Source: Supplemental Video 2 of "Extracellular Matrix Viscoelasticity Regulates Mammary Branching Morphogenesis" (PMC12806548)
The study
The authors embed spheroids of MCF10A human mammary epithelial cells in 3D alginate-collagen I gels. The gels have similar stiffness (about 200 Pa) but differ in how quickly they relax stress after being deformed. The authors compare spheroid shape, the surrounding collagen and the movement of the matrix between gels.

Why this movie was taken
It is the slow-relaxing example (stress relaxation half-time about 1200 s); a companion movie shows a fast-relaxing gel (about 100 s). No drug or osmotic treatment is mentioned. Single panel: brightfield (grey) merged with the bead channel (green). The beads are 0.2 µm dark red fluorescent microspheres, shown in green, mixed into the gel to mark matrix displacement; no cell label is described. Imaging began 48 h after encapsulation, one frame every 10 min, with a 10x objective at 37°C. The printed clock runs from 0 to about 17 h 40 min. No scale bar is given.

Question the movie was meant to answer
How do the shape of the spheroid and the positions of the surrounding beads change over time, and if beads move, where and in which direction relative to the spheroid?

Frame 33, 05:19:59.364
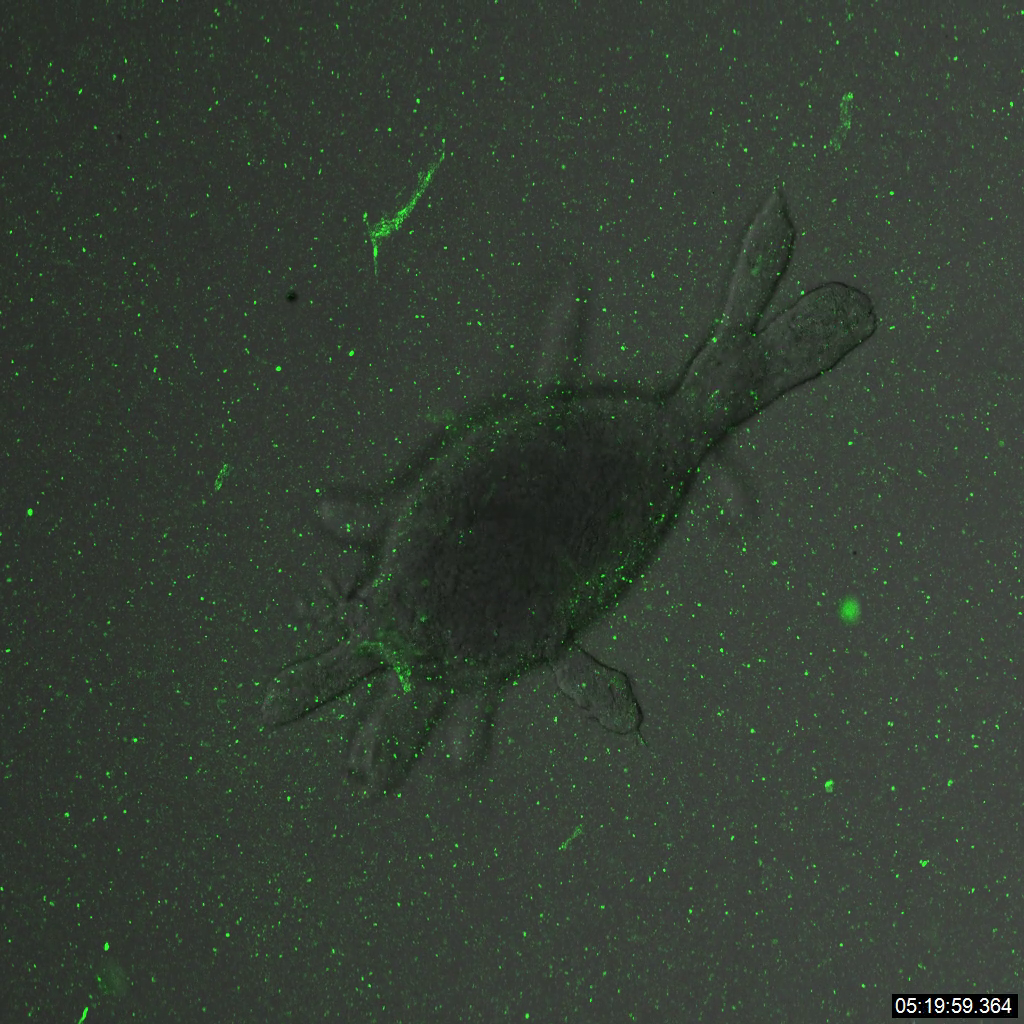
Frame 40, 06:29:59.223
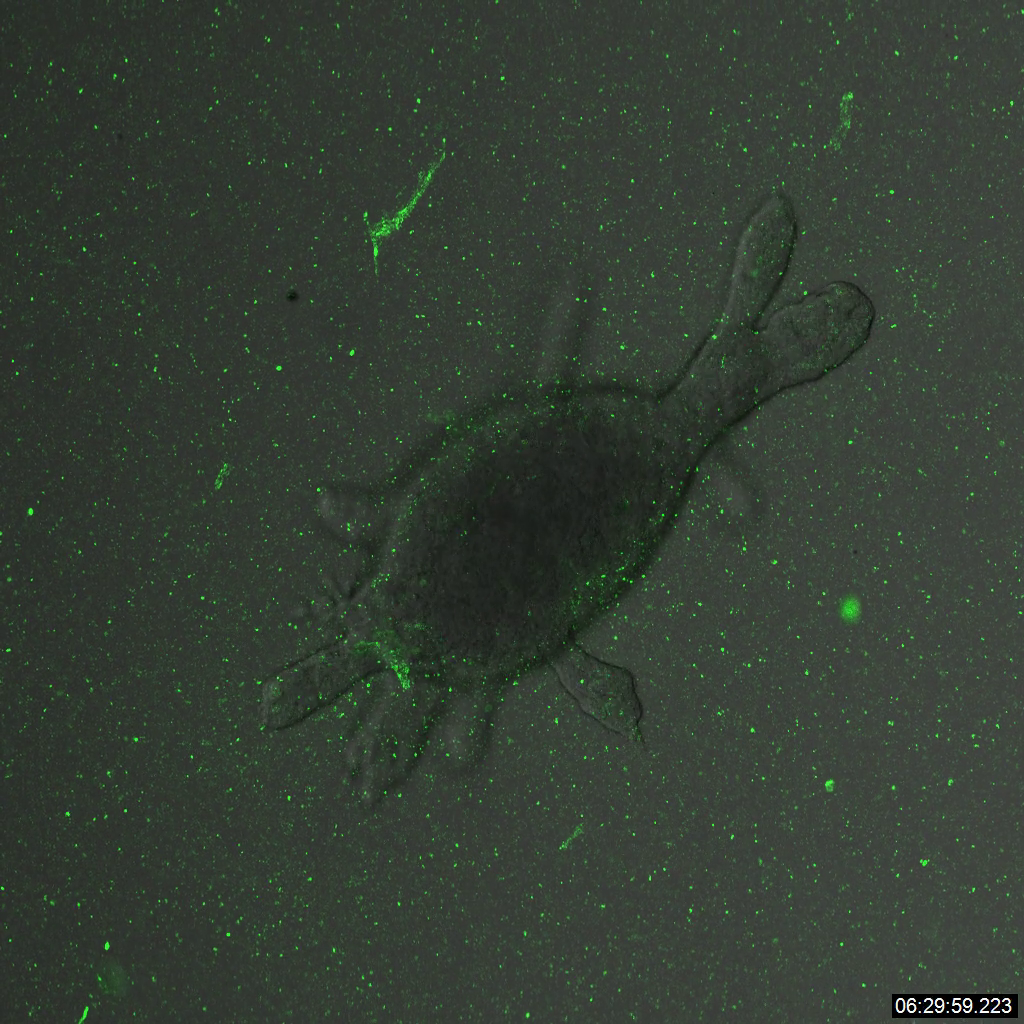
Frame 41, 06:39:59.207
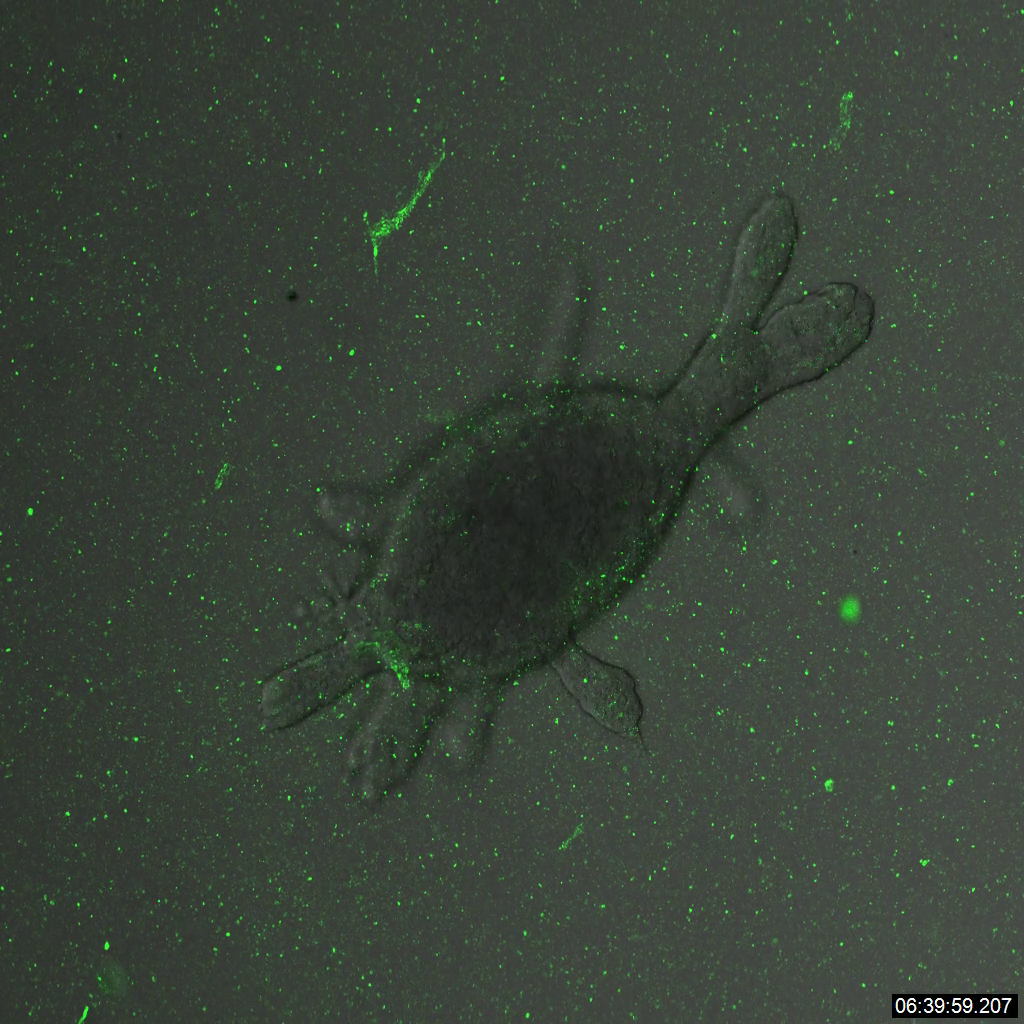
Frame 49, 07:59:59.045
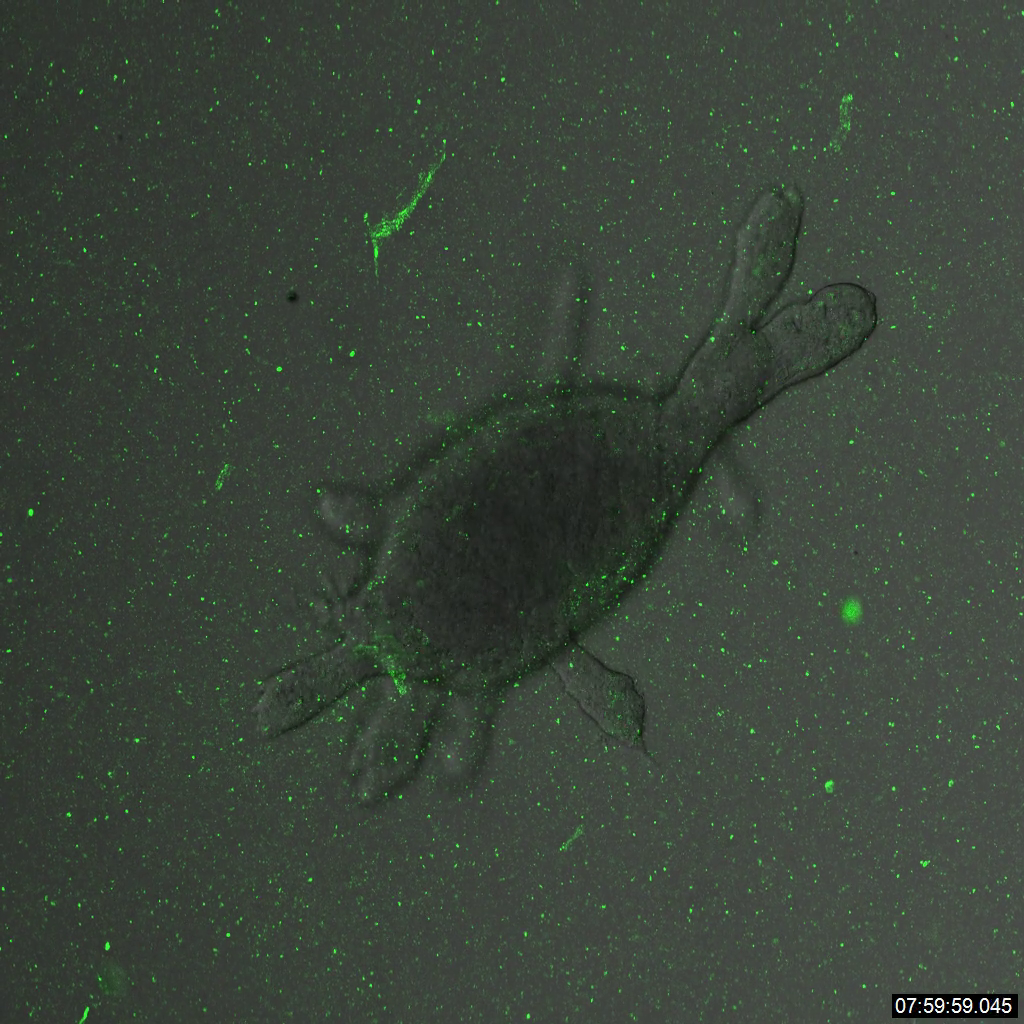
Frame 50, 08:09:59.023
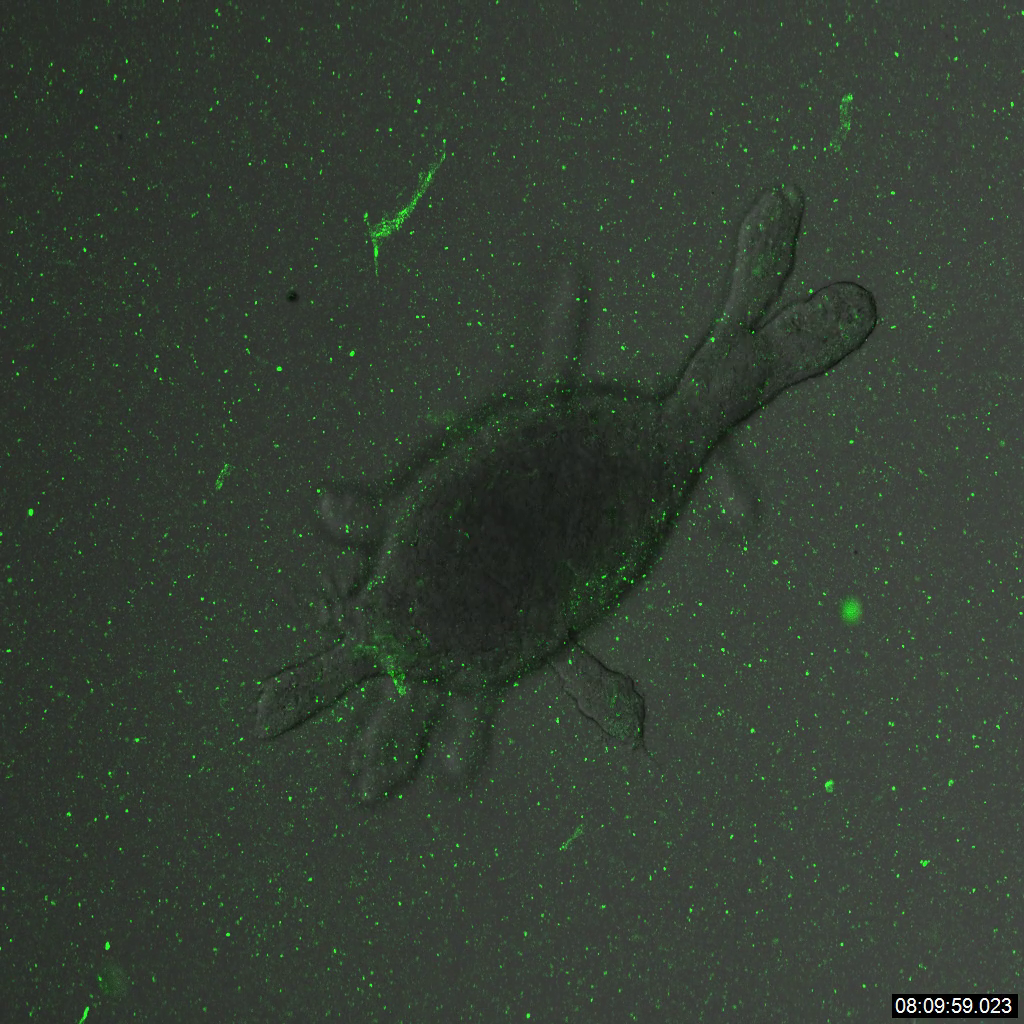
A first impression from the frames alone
Inward matrix pull is gated by tip state: present with spikes or points, stalled when tips are rounded. In the frames, tips alternate between rounded lobes and thin spikes. Beads ahead creep inward mainly while the tip is pointed, stall from about frames 50 to 64 when the bud and narrower prong are rounded, and move most after frame 78. The broader prong stays rounded and never shows a clear pull, although it also lengthens, so it acts as an internal control. Inference: traction is switched on and off at each tip, and outgrowth can proceed with or without it, in a pulling (spike) or a pushing/swelling (rounded) mode. The fit is imperfect: beads ahead of the bud hardly moved just after its spike returned, and the bead shifts are small and seen in one plane.

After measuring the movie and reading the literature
Gel pull is not switched by spikes
Three of four measured branch tips of one breast-cell spheroid draw the gel towards themselves unevenly over time, as the paper already reports, but in none of the three was the pull significantly stronger while the tip was spiked than while it was rounded; a weak link cannot be excluded.

Limits first. This is one spheroid in one plane, tip shapes were scored before the velocities but not truly blind, and no actin or myosin was imaged. The only other movie has no spiked branches, so the finding cannot be repeated.

A breast epithelial spheroid in a slow-relaxing gel extends several branches. The first reader proposed that tips pull the gel when they bear spikes and stall when rounded.

The ingredients are real. Stabilised brightfield shows tips alternating between rounded lobes and spikes. Gel ahead of three of four tips is drawn inward by 12.3, 6.4 and 8.6 pixels, relative to distant beads; block matching agrees (9.2, 8.7, 7.5). Pull pauses in frames 58-67 at two of the three, and the bud pulls hardest after frame 78.

The proposed switch fails its own test. Spiked and rounded periods did not differ significantly at any of three tips (p=0.20, 0.83, 0.24), and the prong's difference was reversed. Pooled p was 0.18 to 0.31 and was insensitive to shifting the state boundaries by three frames. A simulated gate of 0.6 pixels per hour, about the whole pull of spiked tips, was detected in 57 of 60 runs; gates of 0.2 to 0.4 would often be missed. So an on-off switch is unlikely, but a weak preference is open.

Counts cut both ways. Three of ten velocity peaks fell in rounded frames and 27 of 40 stalled frames were spiked. But of the five peaks clearest of distal noise, four were spiked; only the bud's at frame 11 was rounded. The bud's long spike was out at frames 47-56, when the first reader called it rounded, yet the brief stall then is within noise.

The broad prong is a poor control: it has brief points, and the sign of bead motion ahead of it depends on drift correction. A separate pushing mode is not shown.

A post hoc idea, that thin spikes probe while broad protrusions pull, fits the bud, not the prong, and the arm only until the slow rise in pull is removed.

The paper reports intermittent pulling, maps this very spheroid in Fig. 4B, and plots a rise, plateau and rise in Fig. 4C. Figures 2, 3 and 5 add no tip-shape time course. The nearest earlier work, on mammary organoids, ties non-continuous pull to cell movement in the branch (PMC8115695). Nearby beads in the fast-gel movie moved mostly inward, unlike the paper's description; this needs 3D data.

What is left as new is a negative test in one spheroid. The cause of the bursts is untested.

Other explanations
1. Spikes switch traction on and off (first reader). For: bud 58-67 and 78-98, arm after 84, 4 of the 5 clearest peaks. Against: 0 of 3 tips significant, prong difference reversed, a full-size gate should have been seen. About 8%.
2. Spikes weakly favour pull (0.2-0.4 px/h). Not excluded: detected in only 23-42 of 60 simulations. About 25%, overlapping the best explanation.
3. Only broad or tapered protrusions pull; thin spikes probe. Post hoc and unblinded. Bud: broad 0.89, thin 0.22, none 0.36 px/h, below every shift of the null and kept in frames 7-73 and after detrending. Arm lost on detrending (p=0.14); prong nothing (p=0.38). 1 of 3 tips. About 12% as a rule.
4. Pull and taper both rise with time. Explains the arm, not the bud.
5. Drift, focus or scan distortion. Net pull at 3 tips survives rigid, affine and block-matching analysis. But individual short peaks and stalls are close to distal noise, so minute-by-minute velocities, the broad prong's sign and any 'pushing mode' should not be read.

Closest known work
Nearest: PMC8115695 (opened): human mammary organoids in collagen; non-continuous bead pull and relaxation ahead of branches, discontinuous elongation, filopodia-like protrusions on leading cells, inward beads when branch cells move inward, late rounding into end buds. Differs: pull is tied to cell movement, not spike state.
- PMC12806548 (source, opened): same spheroid, intermittent pull plotted, no tip-shape link in the passages read.
- PMC4763258 (opened): endothelial tips; lamellipodia pull, push and release as they protrude and retract, the closest link between protrusion behaviour and pull. Differs: endothelial, minutes timescale.
- PMC6946139 (opened): endothelial sprouts; non-synchronised, non-continuous activity; beads move away on extension and inward on a main retraction.
- PMC4499882 (opened): mammary epithelial cohorts; beads in phase with cohort length, pulsatile release.
- PMC8394122 (opened): MCF10A acini; probing microspikes give way to contractile stress-fibre cells.
Left as new: only a negative test of spike gating in one spheroid.

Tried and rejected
- Binary spike score with circular-shift nulls: no significant effect at 3 of 3 tips. Rigid drift with only 4 bud beads gave p=0.054, weakened to 0.20 with more beads and affine drift.
- Pooled tests p=0.18 and 0.31; edge jitter does not change this.
- Lag search: inconsistent best lags (1, 3, 12 frames).
- Broad prong p=0.00 in frames 7-77 favours gating but is set aside: mid ROI p=0.50, net sign depends on drift model.
- 'Tips burst independently': dropped as a claim. Correlations are low (near ROI -0.29 to 0.32) but bud and prong share a pause.
- 'Pull while rounded' shown by single peaks: narrowed, since only bud frame 11 exceeds the distal 90th percentile.
- First block-matching run failed, rewritten with a control.

